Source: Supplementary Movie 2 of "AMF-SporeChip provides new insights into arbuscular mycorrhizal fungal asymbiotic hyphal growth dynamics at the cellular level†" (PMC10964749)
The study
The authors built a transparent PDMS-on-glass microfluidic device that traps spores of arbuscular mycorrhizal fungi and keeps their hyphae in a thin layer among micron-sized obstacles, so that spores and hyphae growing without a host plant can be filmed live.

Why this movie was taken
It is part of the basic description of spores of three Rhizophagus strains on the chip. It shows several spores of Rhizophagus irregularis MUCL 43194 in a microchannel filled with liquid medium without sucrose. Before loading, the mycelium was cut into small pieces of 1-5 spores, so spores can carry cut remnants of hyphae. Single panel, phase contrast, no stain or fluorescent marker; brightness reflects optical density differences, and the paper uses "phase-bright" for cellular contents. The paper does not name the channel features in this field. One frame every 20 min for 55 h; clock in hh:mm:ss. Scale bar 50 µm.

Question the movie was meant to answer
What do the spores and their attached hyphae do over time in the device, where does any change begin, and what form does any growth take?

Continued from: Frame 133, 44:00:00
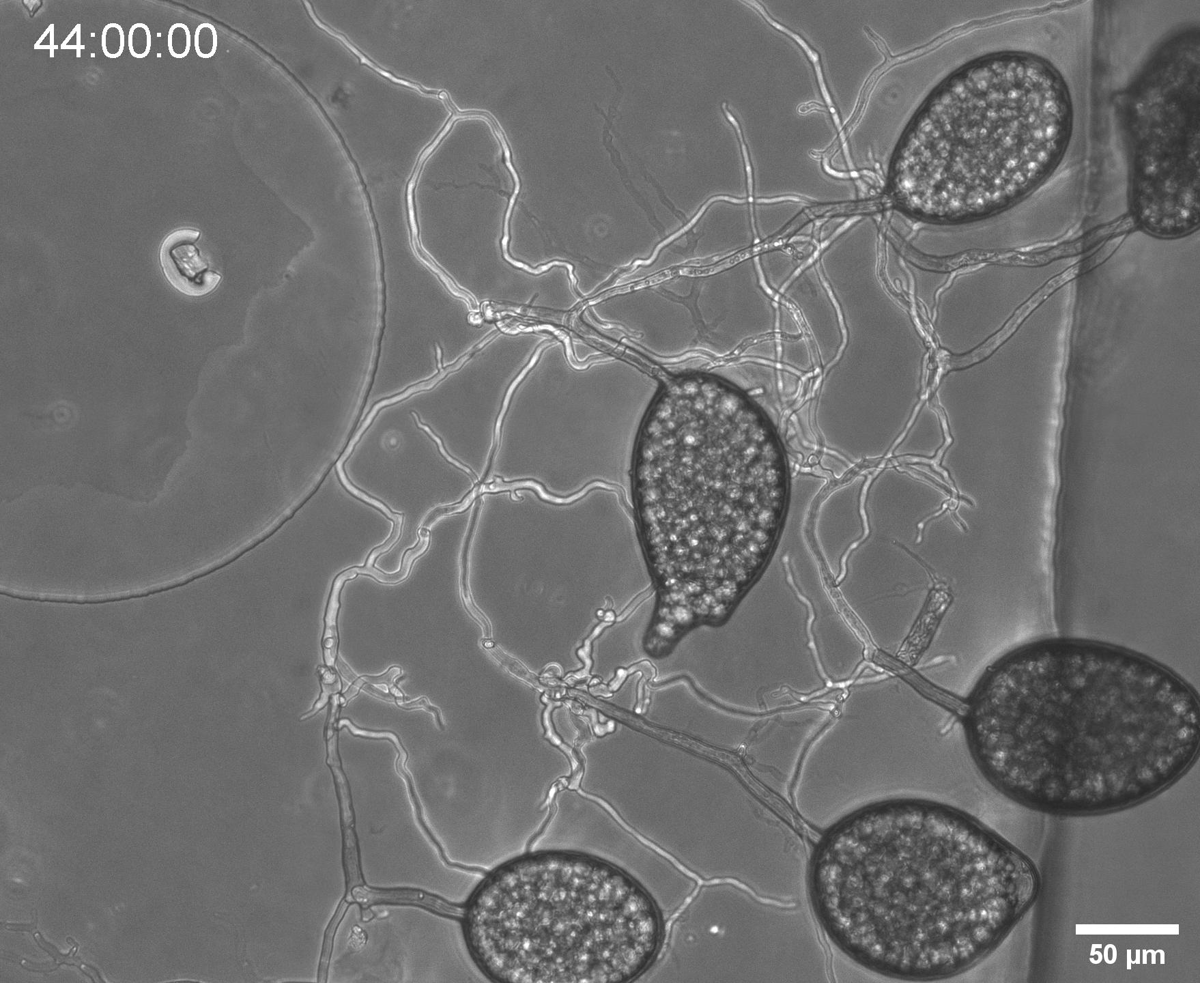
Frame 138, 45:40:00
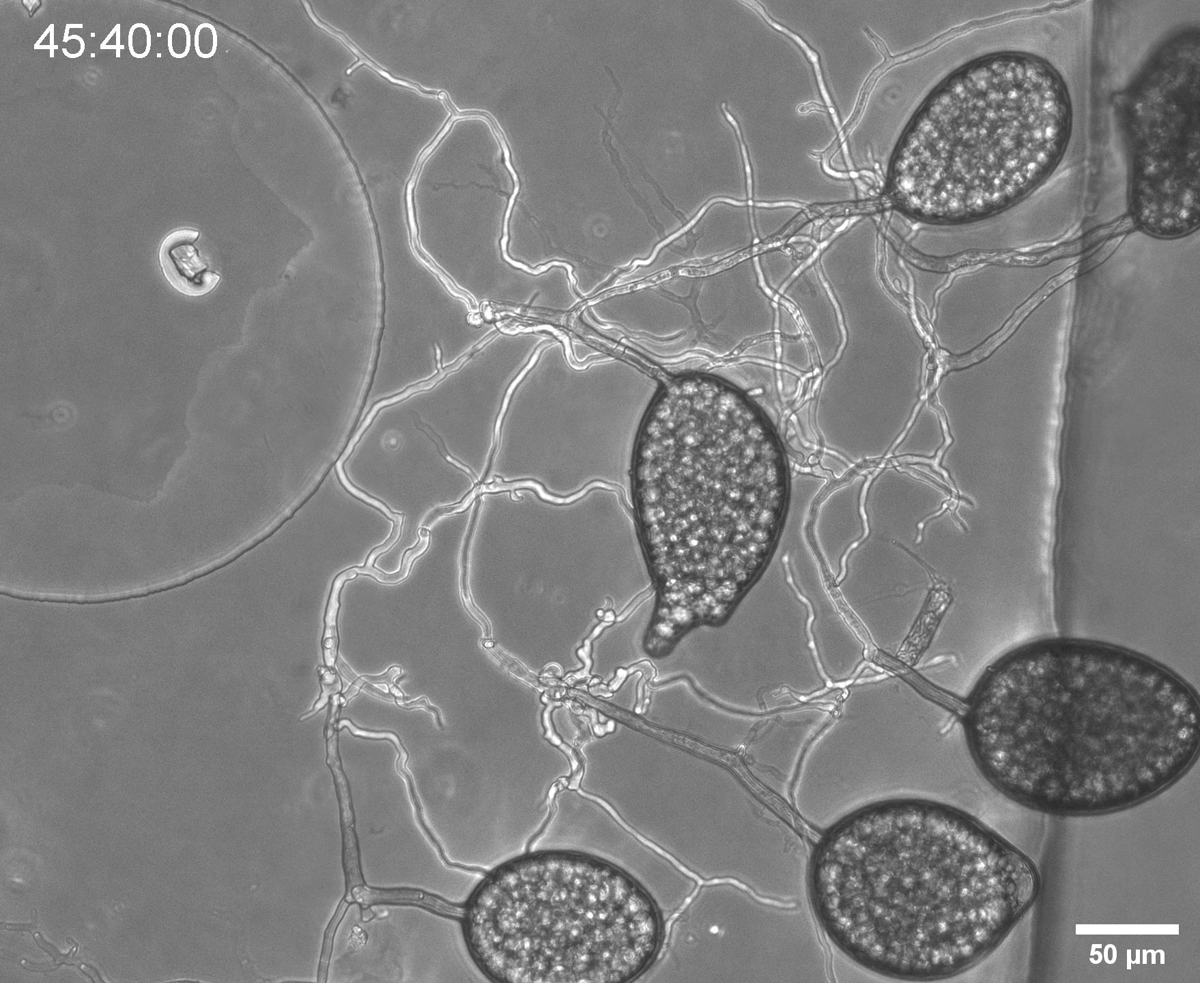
The fungus withdraws contents from a stalled branch while several apices elsewhere keep growing. A short branch, about 45 µm long, leaves the crossing between the lower-left and lower spores' hyphae. It stays bright until 45:00, then its outer 25 µm or so empties within about 40 min. By 45:40 that stretch is a thin, faint wall outline, while the base stays bright and ends sharply. The paling without collapse fits cytoplasm retracting toward the parent hypha, which AM fungi are known to do in unproductive branches, often sealing the emptied part with septa. No septum is resolved, and leakage is possible, though no droplet appears at the tip.

The lower spore's leading tip meanwhile crosses the upper spore's stalk and by about 45:20 reaches that spore's older cut hypha on the far side, where it can no longer be seen to advance; arrest and fusion look alike. The hypha beyond the shared hypha's loop grows about 20 µm along the central spore's stalk (0.2 µm/min). The bud on the shared hypha's outgoing branch becomes a side branch of about 9 µm. Recovered cytoplasm could support such growth, but no transfer is seen. The spores stay full, so this retraction looks local rather than a sign of general starvation.

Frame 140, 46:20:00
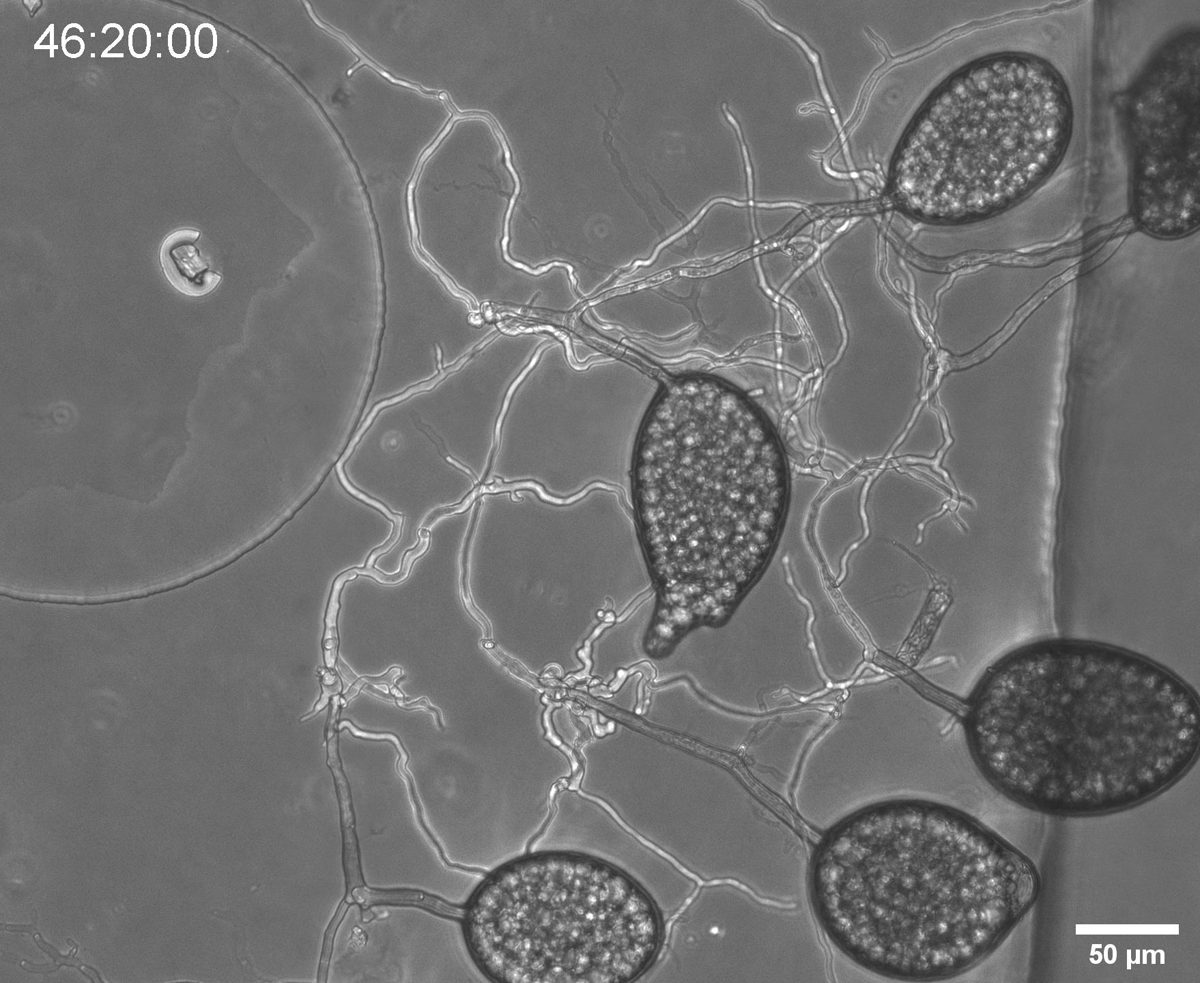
The fungus slows but does not rest. The hypha beside the central spore's stalk keeps lengthening, adding about 9 µm in 40 min (roughly 0.2 µm/min) and curving away from the stalk. A new outgrowth also just shows on the lower-left spore's old hypha, below its wound. By contrast, the lower spore's former leading tip makes no visible advance where it met the upper spore's older hypha; contact, fusion or a flagging apex could each explain that. The small side branch on the shared hypha's outgoing branch scarcely lengthens.

The retraction has stopped for now. The short branch keeps its bright base and thin, empty outer wall, so the boundary between them holds. A septum sealing off the emptied part would explain this, but none is resolved.

Growth has thus passed from fast explorers to a few slower apices, at under half the earlier 0.5 µm/min. The established hyphae stay filled and the spores remain dense with globules, so this looks like reduced tip activity rather than exhaustion of reserves. The globule pattern in the central spore shifts, but slight refocusing could cause that.

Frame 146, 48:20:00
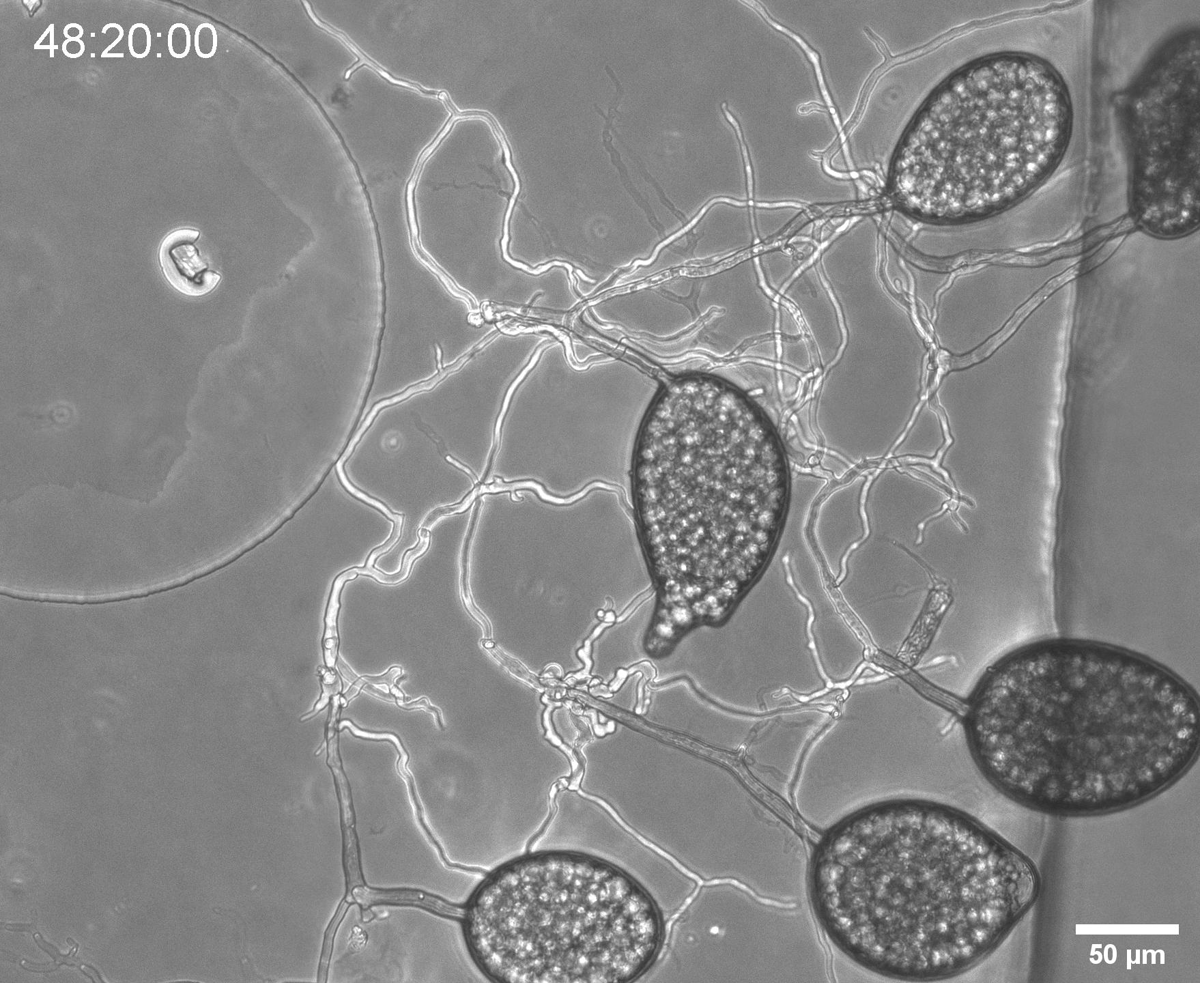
The fungus keeps adding growth through slow, young apices, while its former leading explorer stays where it met the upper spore's older hypha. Beside the central spore's stalk, the curved hypha lengthens by about 13 µm, and its tip becomes knobbly. Near the end of the shared hypha's hooked loop, a new prong emerges at about 47:00-47:20 and reaches roughly 14 µm by 48:20, close to 0.2 µm/min. A spur already present beside this hypha's wound lengthens only a few micrometres and curls. On the lower-left spore's old hypha, the outgrowth below the wound gains about 8 µm by 47:40, then pauses.

These sites lie on or beside old fragments, so the older hyphae probably still hold enough cytoplasm and turgor to set up new apices. Each is slower than the earlier explorers' 0.5 µm/min; weaker supply or weak polarity at the tips could explain this.

The retracted branch remains empty beyond its bright base. The upright branch, idle for many hours, still holds its contents. The spores still look full, arguing against general exhaustion.

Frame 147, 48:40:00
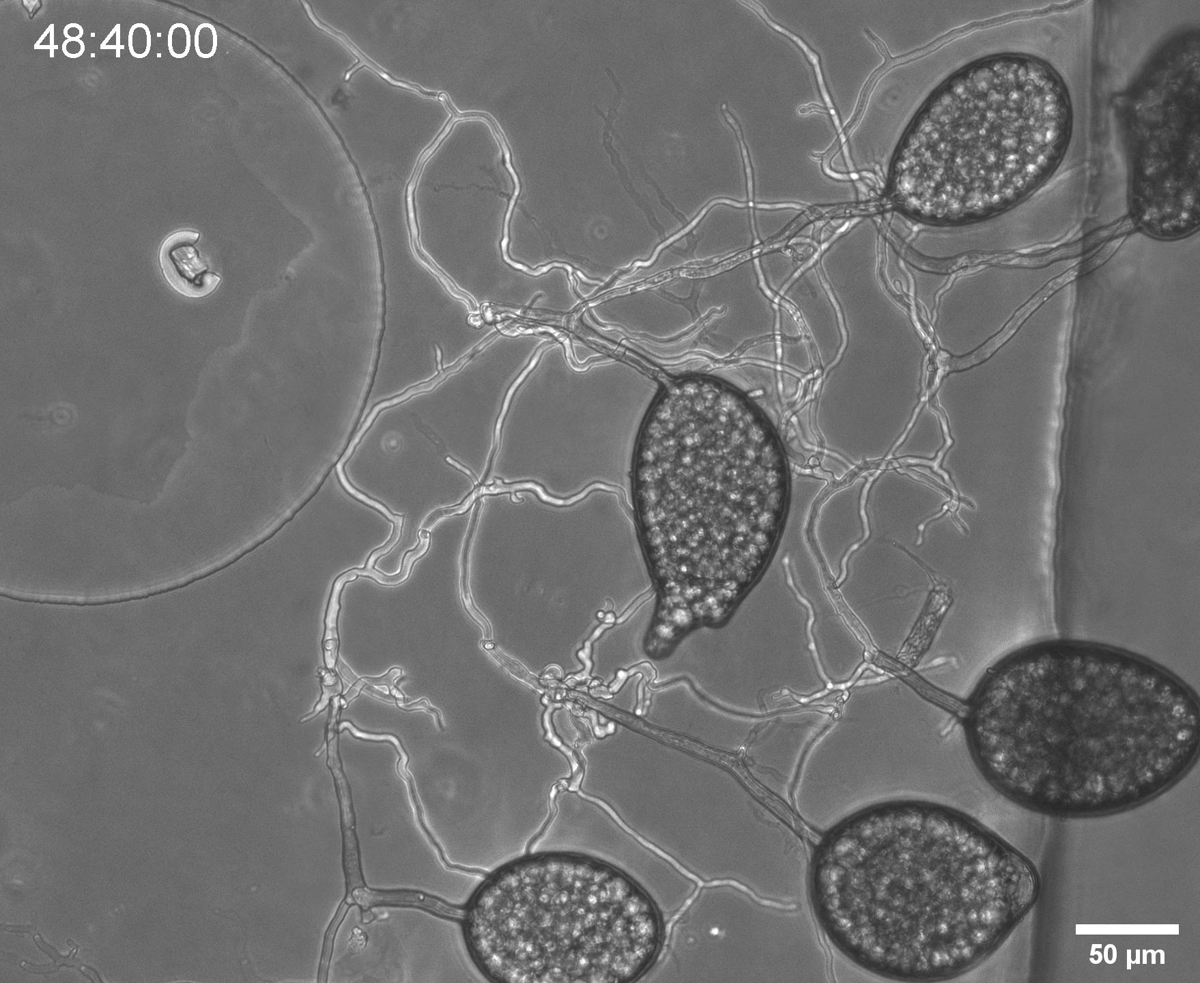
The fungus shows only small changes in these 20 min, one of them a start of withdrawal. At the upright branch, idle since about 18:40, the outermost 8 µm or so loses its bright contents while the rest is still filled. Cytoplasm is probably beginning to leave the tip first and move toward the base, though one interval cannot yet exclude a local change.

The prong near the end of the shared hypha's loop adds about 4 µm (roughly 0.2 µm/min), heading for its parent hypha. The knobbly hypha beside the central spore's stalk gains perhaps 1-2 µm, too little to separate from slight refocusing. The outgrowth below the lower-left spore's wound and the spur beside the shared hypha's wound hold still.

The network among the edge spores is equally still, with its side branches filled and ending where they did before, and the earlier retracted branch keeps its bright base. Filled hyphae and globule-packed spores again suggest that tip activity, rather than total reserve, is limiting. Small differences in the edge spore's globule pattern could be internal movement or slight refocusing.

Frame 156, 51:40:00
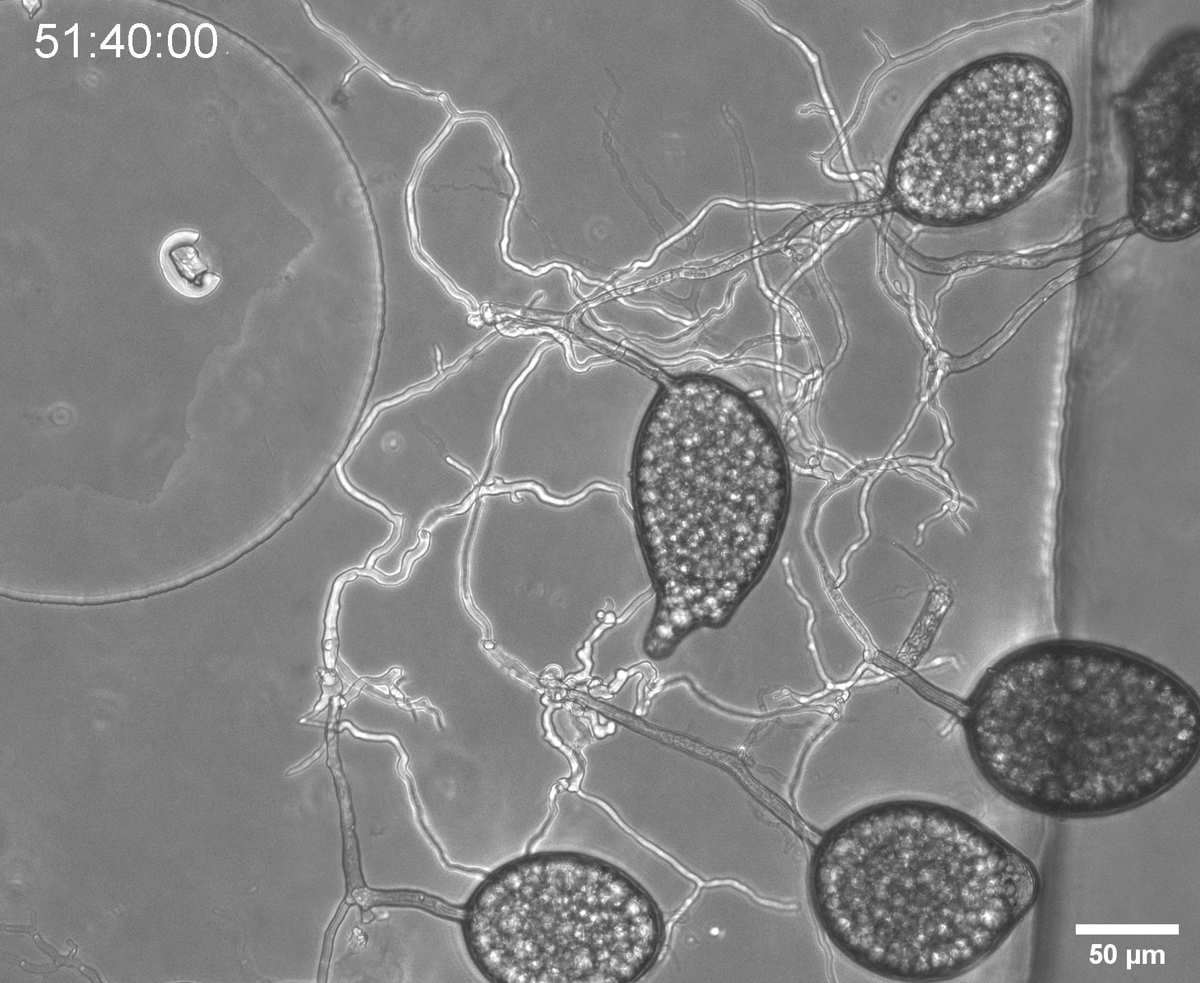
The fungus quickly empties a long-idle branch while one new explorer and several slower tips extend. The upright branch pales from its tip toward its base, and by about 49:20 its free outer stretch, roughly 45-50 µm, is a thin, dim outline that keeps its shape. At about 1 µm/min, this retraction is faster than any tip here grows. It fits cytoplasm withdrawing from unproductive wall, perhaps followed by septa, although none is resolved; leakage seems less likely without a droplet.

The prong from the shared hypha's loop becomes the main grower: it crosses its parent hypha by about 49:40 and adds some 50 µm (about 0.3 µm/min), reaching the knobbly hypha beside the central spore's stalk by 51:40. That knobbly hypha turns upward and adds about 20 µm (0.1 µm/min). On the lower-left spore's old hypha, the outgrowth below the wound gains about 15 µm. Nearby, a tip emerges opposite the hypha that met this old hypha hours earlier, so that contact too was probably a crossing with a long rest. Recycled cytoplasm could support such growth, but no transfer is visible.

The spores remain densely filled, so retraction is probably local reallocation, not exhaustion of lipid.

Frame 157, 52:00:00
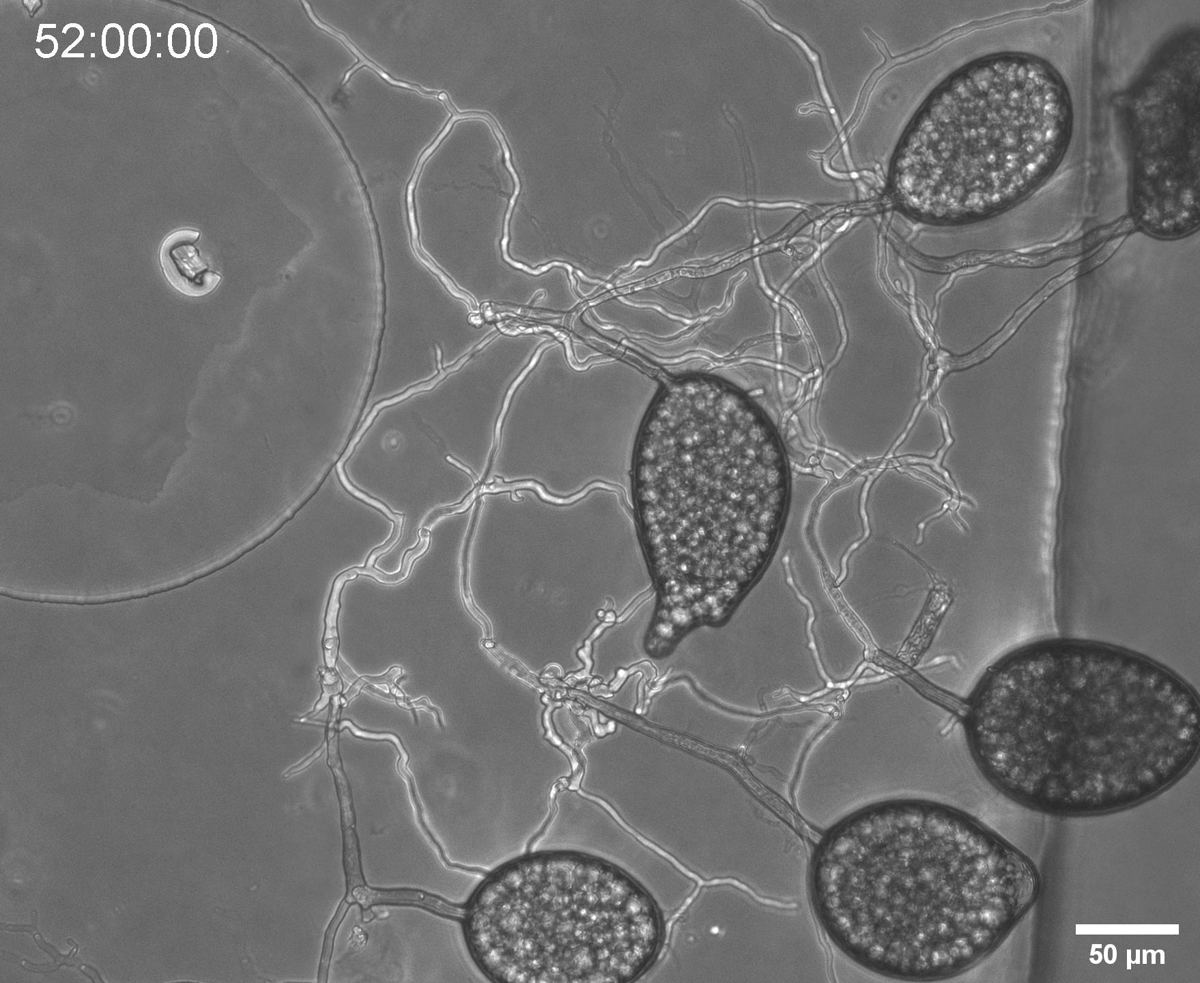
The fungus goes on extending its young apices in these 20 min. A thin, straight tip shoots about 7 µm out of the knobbly cluster toward the central spore's protrusion, at roughly 0.35 µm/min. The hypha from the shared hypha's loop adds about 6 µm as it passes over the knobbly hypha beside the central spore's stalk, so this contact does not stop it. On the far side of the lower-left spore's old hypha, the thin tip opposite the earlier contact gains about 4 µm, while the outgrowth below the wound may have gained 1-2 µm, too little to separate from slight refocusing. Two of these rates approach the earlier explorers', so the apices can still be well supplied.

The upright branch keeps its thin, dim outer outline, and the earlier retracted branch keeps its bright base. These emptied stretches neither refill nor collapse, as expected if rigid wall remains after the cytoplasm has left and perhaps been sealed off. The network beside the edge spore still holds its contents, and its side branches end where they did before. The spores remain packed with globules.

